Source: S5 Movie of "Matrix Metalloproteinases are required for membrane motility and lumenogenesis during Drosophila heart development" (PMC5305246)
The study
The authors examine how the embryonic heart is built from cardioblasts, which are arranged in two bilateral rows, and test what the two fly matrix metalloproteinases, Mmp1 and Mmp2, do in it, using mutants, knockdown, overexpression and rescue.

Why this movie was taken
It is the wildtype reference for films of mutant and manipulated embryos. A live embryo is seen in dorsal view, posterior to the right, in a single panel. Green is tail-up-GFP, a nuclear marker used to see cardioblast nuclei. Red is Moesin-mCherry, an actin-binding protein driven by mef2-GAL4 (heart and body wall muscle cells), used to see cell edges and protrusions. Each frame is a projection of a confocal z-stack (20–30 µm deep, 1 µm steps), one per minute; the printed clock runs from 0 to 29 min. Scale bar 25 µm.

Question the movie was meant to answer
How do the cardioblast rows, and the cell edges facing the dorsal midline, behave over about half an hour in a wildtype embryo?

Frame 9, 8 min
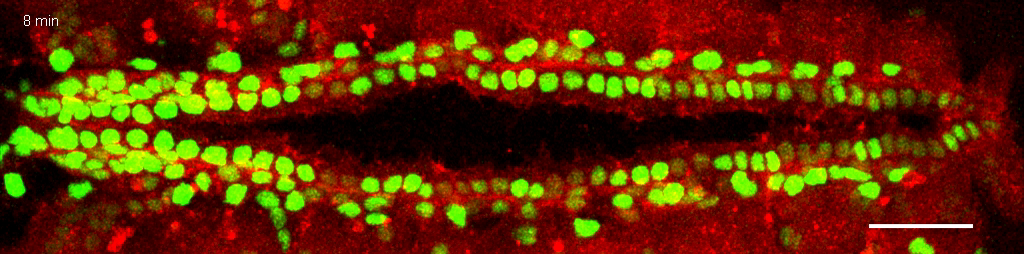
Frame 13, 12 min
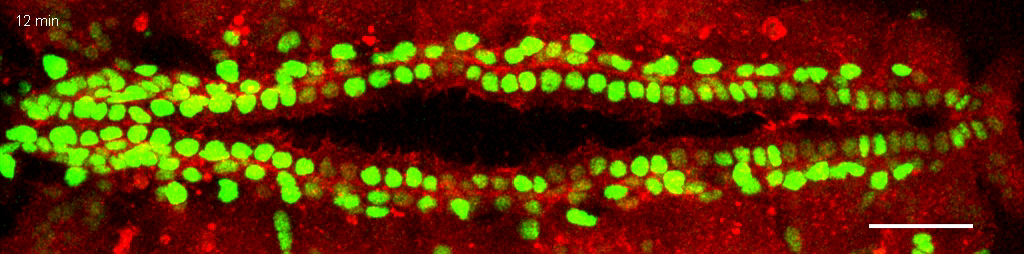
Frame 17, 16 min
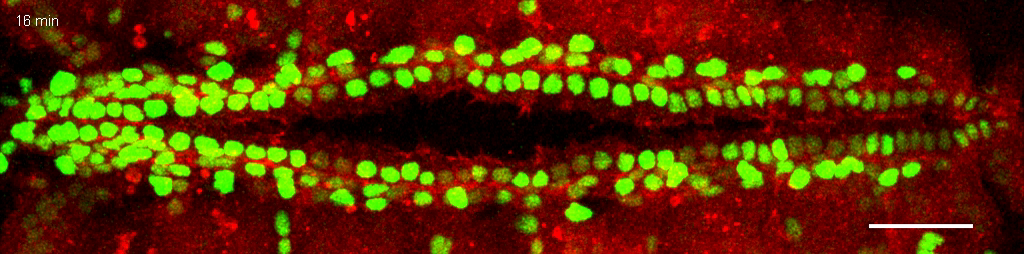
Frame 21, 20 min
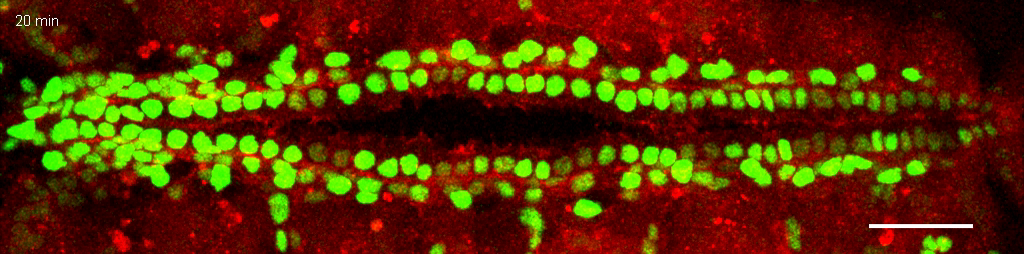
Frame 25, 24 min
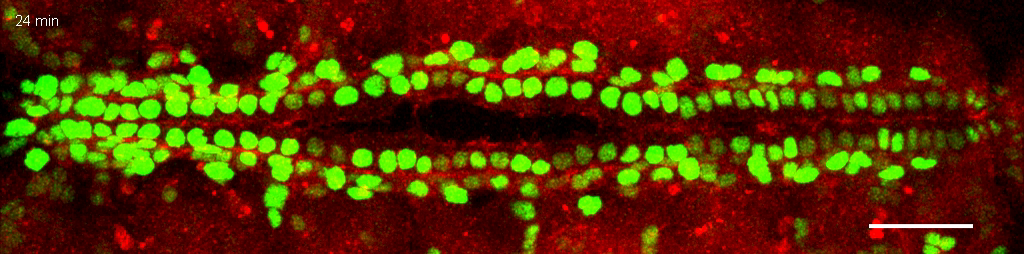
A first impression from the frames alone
Bridges across the midline form between bright tail-up-GFP cardioblasts, while dark pockets persist opposite dim ones. Seen: the waist that closes at 14–16 min lies between groups of bright nuclei on both sides, and the slit left behind it lies beside dimmer nuclei. The strand at 21 min lies beside the last bright nucleus before a dim pair in both files, and the opening just behind it faces that dim pair. The 29 min bridge also lies among mostly bright nuclei, and the rear pocket seen at 2–18 min lies beside mainly dim ones. Known: cardioblasts alternate in subtypes along each file, and matching across the midline is subtype-selective in other work. Inference: closure may skip ahead because one subtype joins first and the other leaves the last openings, rather than because contact simply happens where the gap is narrowest. Reporter brightness is not a proven subtype marker here. Deeper cells would look dim and could also have deeper, less visible leading edges.

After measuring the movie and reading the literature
Nucleus brightness does not predict heart-row joining order
In one wildtype fly embryo, the named bridges between the two rows of heart cells do lie by brightly labelled nuclei, but the gap stayed wider opposite dim nuclei at only 3 of 6 places, and at 2 of those 3 the rows had also started farther apart, so brightness gives no reliable rule for where the rows join.

The missing tests come first. The film has no cell-type label and no separate depth slices, and the set holds no second wildtype film with these labels. What follows is one embryo, with cell type untested.

The fly heart forms when two rows of cells meet at the midline. The first reader proposed that cells with bright nuclei join first and that dim ones leave the last holes. The examples largely exist: the waist of 14-16 min, the strand near 22 min and the 29 min bridge lie by bright nuclei, and the rear pocket lies between dim ones. The slit is mixed, and an early bridge at 8 min forms among mainly dim nuclei.

I then counted every dim group. They form six midline sites. The gap was on average wider than beside bright neighbours at 3 of 6. At two of those the rows had also begun farther apart, leaving only the rear pocket unexplained by distance. Over 63 tracked cells, closure time followed starting separation (rho 0.92 and 0.93), and brightness added little (-0.15 in each row, p 0.26-0.30). About a third of cells had not closed by the end, which weakens that test in the centre.

Some results point the other way. After removing the lens shape, dark width is weakly linked to dim nuclei (r -0.18, p about 0.05), more so late (-0.16 to -0.47 over nine settings). The link vanishes (+0.04) without the widest site. In the mmp2 and Mmp2-overexpression films there was no significant link overall (+0.06 and -0.10), though late values were mostly negative, and three mmp2 settings reached p 0.02 or less. A planted moderate effect was detected in the wildtype film; a small one could be missed.

Dim nuclei recur every 25-30 um in the lower row, like the known four-Tinman, two-Seven-up repeat. But at the rear they come in fours and the two rows agree only moderately, so brightness cannot stand in for type. Red is not lower at dim nuclei, which argues against simple depth dimming.

The source paper's Figs 5, 6, 7, S2 and S3 show or count protrusions, not contact order by cell type; S2A relates filopodia number to distance from the midline. The nearest paper opened, PMC11947472, concerns which types pair, not which pair meets first.

I judge an uneven, mainly geometric zipper about 75% likely. That geometry is the cause is inferred. A small late advantage for Tinman-type cells remains possible, at about 12%. Several wildtype embryos with a subtype reporter and unprojected stacks would decide it.

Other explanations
1. Subtype-ordered closure (about 12%). For: lower-row dim groups recur every 104-126 px (25-30 um), like the 4 Tinman:2 Seven-up repeat; widest last opening has dim pairs on both sides; late negative trend; rear pocket. Against: 3 of 6 dim sites are not wider; effect gone without one site; early absent; not reproduced. Brightness is not a clean subtype marker: rear dim cells come in fours, left-right agreement only r 0.42, and some expected upper pairs are near saturation (548/575 at 247/245). A poor marker also means that this test cannot rule subtype order out.
2. Dim nuclei merely deeper (about 5% for the whole pattern). Against: red is not lower at dim nuclei (141 v 118 upper, 124 v 121 lower in nucleus; 172 v 144, 142 v 148 lateral). For, or at least not excluded: wildtype cross-section S3C Fig shows nuclei of different brightness and depth; overlapping tissue could hide depth loss. Needs z-slices.
3. Projection artefact (about 5% for the waist, much higher for the thin 22 min strand and 2 px break at 29 min): edges at different depths can look joined. Repeated frames are absent (steady frame differences), mean red falls 99.2 to 82.8, and fading would delay apparent closure.

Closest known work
Nearest: PMC11947472 (opened, passages): 4-2 Tin/Svp pattern, Fas3 in Tin and Ten-m in Svp cells, filopodia matching partners. Same: subtype adhesion at the midline. Differs: which cells pair, not which pair touches first. PMC13227416 (opened): lumen area and closure rate by sex; no subtype order in passages read. PMC3305622 (opened): same labels (tup-F4-GFP, Moesin-mCherry), protrusions contact partners; no subtype order found. PMC5305246 (source): filopodia rise nearer the midline. PMC6033539 and PMC7928361: search listing only. The original selective-adhesion paper was not found in the index. Left as new: only an unproven late bias in contact order.

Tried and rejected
Per-nucleus closure time at three red thresholds with separation or initial dark width held constant: no stable effect. Against my reading: lower row x 300-620 at threshold 25 gave partial -0.72, p 0.00 with initial dark width held constant; at 35 and 45 it was -0.07 and -0.19, with most of those cells censored. Upper row x 300-620 at 35 gave -0.45, p 0.07. Green bleed-through into red: not seen. Depth dimming: not supported by red. Protrusion reach by brightness: no clear difference. First midline trace failed at the front and was replaced. Changed on checking: the slit's last remnant borders a dim cell too, so it is no longer used as a clean counterexample.

